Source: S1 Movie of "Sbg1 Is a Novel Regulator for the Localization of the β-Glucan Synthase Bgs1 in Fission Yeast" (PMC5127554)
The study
The authors ask what Sbg1, a small, little-studied protein with a SKN1 domain, does in cytokinesis and in cell-wall and septum formation in Schizosaccharomyces pombe. They delete or deplete it and film the cells.

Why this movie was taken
It is part of the basic description of the deletion (sbg1Δ). Spores from dissected tetrads were germinated on YE5S plates, without added sorbitol, and imaged 24 h after dissection by spinning-disk confocal microscopy. GFP-Psy1 marks the plasma membrane (green); Rlc1-tdTomato, the tagged myosin regulatory light chain, marks the contractile ring (red). The four panels are unlabelled; from their appearance they are probably Rlc1 alone (top left), Psy1 alone (top right), the colour merge (bottom left) and transmitted light (bottom right). One frame every 10 min for about 200 min; the printed clock is h:min, 00:00 to 03:20. No scale bar is shown.

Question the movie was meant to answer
What happens over time to the contractile ring, the plasma membrane and the cell as a whole in a cell without Sbg1?

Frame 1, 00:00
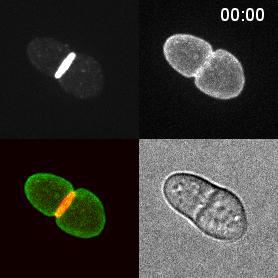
This is a fission yeast cell without Sbg1, grown from a spore and caught partway through cytokinesis. Normally an actomyosin ring assembles at mid-cell and constricts over roughly half an hour to an hour. Glucan synthases in the membrane behind it lay down the septum. How much of the inward force against high turgor comes from growing wall and how much from the ring is still debated (PMC5066963). Once the septum closes, its primary layer is digested and the daughters separate, so the new wall must by then be strong enough to hold them. The deletion tests whether ring, membrane and wall stay coupled without Sbg1.

The ring is assembled and compact: Rlc1 forms a single dense band, a ring seen edge-on, with little signal elsewhere. It spans clearly less than the width of either half, either because it has already narrowed or because the halves have bulged on each side of it. GFP-Psy1 shows the plasma membrane folded in sharply to the ring's edges, whereas the outer wall in transmitted light has only a shallow waist, so wall or septum material probably fills the notch. Both halves are intact, with continuous membrane and granular cytoplasm. The cell is stubby and rounded rather than rod-shaped, suggesting poorly shaped wall growth, although young spore-derived cells can also be rounded. One frame cannot show whether the ring is constricting or stalled.

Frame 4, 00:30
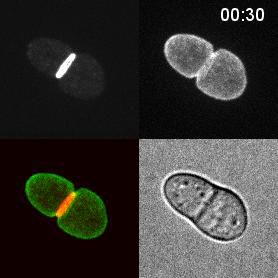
The ring has almost stopped constricting. Over thirty minutes the Rlc1 band shortens by only about 4%, whereas a wild-type ring filmed in the same study lost about a third of its width in that time and was gone within about an hour. GFP-Psy1 shows the membrane still folded to the ring's edges, with no clear further ingression.

The ring is not falling apart: Rlc1 stays compact and in place, so myosin is retained but produces little net closure. A likely explanation is that the glucan synthases behind the ring add wall too slowly without Sbg1, since Bgs1, the primary-septum synthase, fails to reach the division site in such cells (PMC5066963); weak ring tension could contribute. A pause before constriction is not excluded after only thirty minutes.

The line across the division plane in transmitted light looks sharper, but focus varies between frames, so it does not establish that the septum has closed. The two halves are meanwhile enlarging: the area inside the GFP-Psy1 outline grows by about 4% while the neck stays the same width. The wall is therefore extending outside the division site, although both halves remain intact.

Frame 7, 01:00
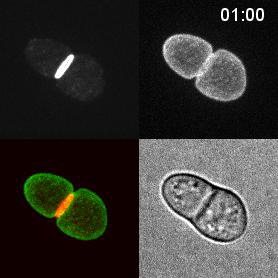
The ring remains all but stalled: an hour into the movie the Rlc1 band is only about 6% shorter than at the start, in the time a wild-type ring in the same study needs to close. A brief pause is therefore less likely. GFP-Psy1 still folds in to the ring's edges, so membrane and ring remain coupled at an opening that is probably still wide.

Rlc1 also stays dense and confined to the division plane, so the cell is maintaining the ring rather than dismantling it. In other work, the glucan synthase mutant cps1-191 also arrests with a stable ring (PMC8471060), and the septation signalling pathway helps maintain rings. A similar response is plausible here, but this movie does not show that signalling.

The line across the cell persists in transmitted light, consistent with septum material, but an incomplete septum seen edge-on could look the same. The halves keep swelling around the fixed neck, their outlined area now about 7% above the start. The existing wall still holds turgor, but it is yielding or growing rather than resting while division is stuck.

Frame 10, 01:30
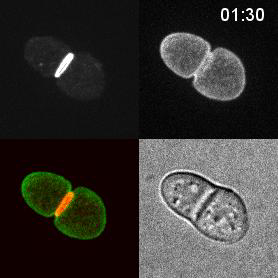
The cell is still held in the same unfinished division. The Rlc1 ring is no narrower than at 01:00, which makes about ninety minutes of near-arrest. The band again shows a dim streak inside it, as it did at 00:30 and 01:00, so it is a thin loop seen slightly tilted. This supports an open ring, with myosin at the rim of a persistent opening rather than spread across a closed septum.

GFP-Psy1 still meets the ring at both edges, so the membrane has neither advanced past it nor pulled away. The halves, however, have clearly enlarged: each is about 8% wider than at the start and the whole cell only about 4% longer, while the neck has not widened. Normal growth would lengthen the tips, and usually pauses during septation, so this widening suggests side walls that yield to turgor or receive misplaced wall. Both halves remain intact with granular cytoplasm. The line at the division plane in transmitted light has become more pronounced than in the first frames, which could be thickening septum wall.

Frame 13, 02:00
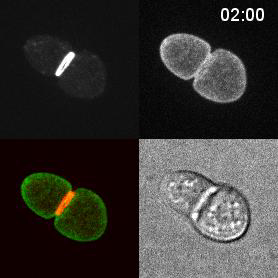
The cell is still arrested with an open ring. After two hours, about twice the time a wild-type ring in the same study needs to close, Rlc1 spans the same width as at 01:30. Its loop keeps a dim centre, so the opening between the halves probably persists. The myosin band also remains dense and undivided, which makes slow ring disassembly an unlikely cause of the stall. A block in what the ring is coupled to, most likely septum wall synthesis, still fits best, though Rlc1 shows only that myosin is present, not how hard it pulls.

GFP-Psy1 remains continuous around both halves and meets the ring at its edges, with neither further ingression nor retreat. Swelling continues: the outlined area is now about 15% above the start, with the larger half about 11% and the smaller about 9% wider around an unchanged neck. The smaller half's faint outline in transmitted light comes and goes with focus, so it is not a sign of lysis. The septum line has nevertheless brightened steadily across those focus changes, so wall is probably still accumulating at the division plane without closing it. Cells with defective Bgs1 are known to build thick secondary septum in compensation (PMC5066963).

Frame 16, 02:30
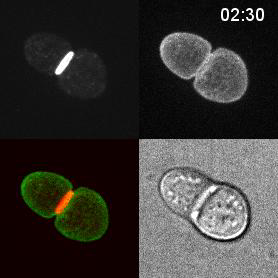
The cell remains arrested, now for two and a half hours. The Rlc1 band is at most about 3% shorter than at 02:00 and about a tenth shorter than at the start, so any closure is extremely slow. Its dim centre is no longer resolved, yet with the diameter almost unchanged this reflects tilt or saturation, not closure.

GFP-Psy1 still folds in at the ring's edges. Faint signal along the division plane could be membrane lining the annular ingrowth above and below the opening, so it does not show that the daughters are sealed apart.

The halves are still swelling. The outlined area rises another 4% or so since 02:00, to about 20% above the start, and the larger half is about 14% wider than it was while the neck has stayed fixed. This steady, mostly sideways enlargement cannot be a change of magnification, and fading of GFP-Psy1 would make it look smaller, not larger. Both halves keep a continuous membrane and granular contents, so the wall still bears turgor, but it is stretching or growing under it. The defect therefore probably extends beyond the septum to the lateral wall, though weak ring tension could also contribute to the stall.

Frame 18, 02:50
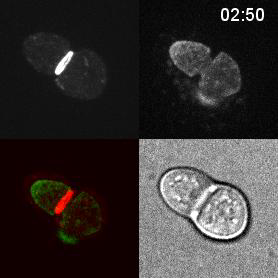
The cell bursts during the 02:50 time point, ending nearly three hours of arrest and swelling. At 02:40 GFP-Psy1 still outlines two full, rounded halves, about a fifth larger in area than at the start. By 02:50 both membrane outlines have shrunk, dimmed and become angular, and Psy1-labelled fragments lie outside, mostly on one flank of the larger half. Rlc1 and transmitted light still show a full-sized cell at 02:50, so the channels were probably recorded in sequence and the rupture fell between them.

Without sorbitol to offset turgor, a weak and expanding wall has probably given way, perhaps from poor glucan synthesis without Sbg1. Light damage could have contributed. The breach itself is not visible, though the debris suggests it lies on that flank, near or just beyond the septum. Faint Rlc1 patches line the same flank just before the burst, but similar isolated spots came and went elsewhere earlier. Both halves deflating together fits a shared cytoplasm through the open ring, whose Rlc1 loop was unchanged just before the burst.

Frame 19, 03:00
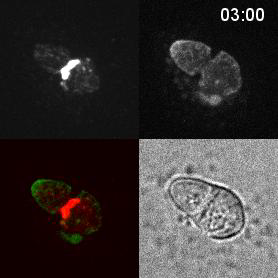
The cell has lysed, and its remains now show where the wall probably failed. Transmitted light shows a wall outline interrupted on the larger half's flank, just beyond the septum, where the Psy1-labelled membrane clump lies. This strengthens the earlier guess of a breach beside the division site. The wall elsewhere has shrunk and its waist has flattened, as expected when a shell stretched by turgor recoils. Both halves have lost their refractile look, consistent with cytoplasm escaping, and particles now surround the cell.

GFP-Psy1 has changed little since 02:50, so most of the deflation was over within that time point's recording.

The Rlc1 ring is now a kinked, thickened mass with no resolved loop, with a few bright Rlc1 spots scattered through the larger half. It probably buckled passively as its membrane anchorage slackened. This is not constriction: myosin stayed clustered, but the ring lost its shape only after the cell burst.

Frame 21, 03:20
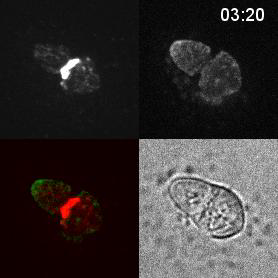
The cell is dead, and its remnant is now mostly static. Loss of material is the main change: the Psy1-labelled clump outside the larger half faded substantially by 03:10 and has lost about half its signal by 03:20. It faded more than the membrane around the halves, which lost under a tenth, so bleaching alone is unlikely; the extruded membrane probably dispersed or drifted out of focus.

The wall gap beside the septum is in the same place as at 03:00 and no wider, supporting a real local break that stopped spreading once turgor was lost. The collapsed wall has not recovered its shape, and the membrane outlines stay angular.

Rlc1 remains a bright, kinked mass of nearly unchanged length, so myosin stays clustered without further closure, probably because ATP and cytoplasm were lost. Overall, this cell without Sbg1 kept its ring but stalled with its membrane folded in at it, swelled steadily on both sides, then burst near the division site. A septum and wall synthesis defect fits all of this, but one cell cannot prove it.

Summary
Fission yeast divides by coupling an actomyosin ring to septum synthesis: the ring guides ingression while new wall is built behind it against turgor. In this cell without Sbg1, the ring was already assembled at 00:00 and the membrane was folded in to it. Over the next 2 h 40 min the Rlc1 band shortened by only about a tenth, whereas a wild-type ring filmed in the same study closed within about an hour. Rlc1 stayed dense at the division plane, resolving as a loop on many occasions from 00:30 to 02:50, and GFP-Psy1 stayed folded in to its edges. The ring was therefore maintained but all but stalled, most likely because septum wall was added too slowly. The septum line in transmitted light grew brighter meanwhile, so wall may have thickened there without closing.

The rest of the cell did not stand still. Both halves swelled steadily from the first frames: by 02:40 the area inside the membrane outline was about 21% larger, the larger half about 14% and the smaller about 11% wider, and the cell about 8% longer, while the neck did not widen. The cell then burst during the 02:50 time point. Rlc1 and transmitted light still show a full cell, while GFP-Psy1 shows shrunken membranes and expelled fragments. Both halves collapsed together, as expected if they shared cytoplasm through the open ring. By 03:00 the wall had recoiled, a gap lay beside the septum, and the ring had buckled. By 03:20 the expelled membrane had faded by about half and the remnant was static.

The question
The movie answers descriptively for this cell. The contractile ring stays intact but nearly stops constricting (00:00–02:40), then deforms only after lysis (03:00–03:20). The plasma membrane stays coupled to the ring without clear further ingression but expands around both halves, then shrinks and sheds fragments (02:50). The cell fails to divide, swells and lyses, with a probable wall break beside the division site (03:00–03:20).

It answers the cause only partly. Defective septum and wall synthesis explains the stall, the swelling and the burst, and in other work loss of Sbg1 function keeps Bgs1 from the division site and lowers the wall's β-1,3-glucan (PMC5066963). Neither wall composition nor ring tension was measured here. Ring assembly and any initial constriction were missed. Another sbg1Δ cell in the same study stalled and swelled similarly but did not burst in 10 h, and elsewhere only 3% of sbg1Δ cells were reported lysing at 24 h (PMC5066963), so the stall and swelling may be more general than the burst. Light damage remains unassessed.

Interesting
1. The wall gap lies on the larger half's flank beside the septum, not across the septum itself. The junction between lateral wall and septum may be the weak point. Location is fairly secure, cause is not; electron microscopy and glucan staining in many cells, with and without sorbitol, would test it.

2. A small Rlc1 spot appears at 02:40 on the larger half's flank where expelled membrane later gathers, and patches line that flank at 02:50 while the cell still looks full. They could be myosin recruited to a failing wall, myosin leaving the ring, or early leakage. Similar single spots came and went elsewhere earlier, and Rlc1 strands off the ring also occur in a sister sbg1Δ cell that did not burst and in cells with defective Bgs1 (PMC4489101). Confidence is low; faster imaging with an untagged control and a second ring marker would separate these.

3. The swelling is proportionally more sideways than lengthwise. This could be wall creeping under turgor or misplaced wall growth. The enlargement is secure, since it is steady over 17 frames while the neck stays fixed; its mechanism is not. 3D volume measurements, sorbitol shifts and growth-site markers would distinguish the two.

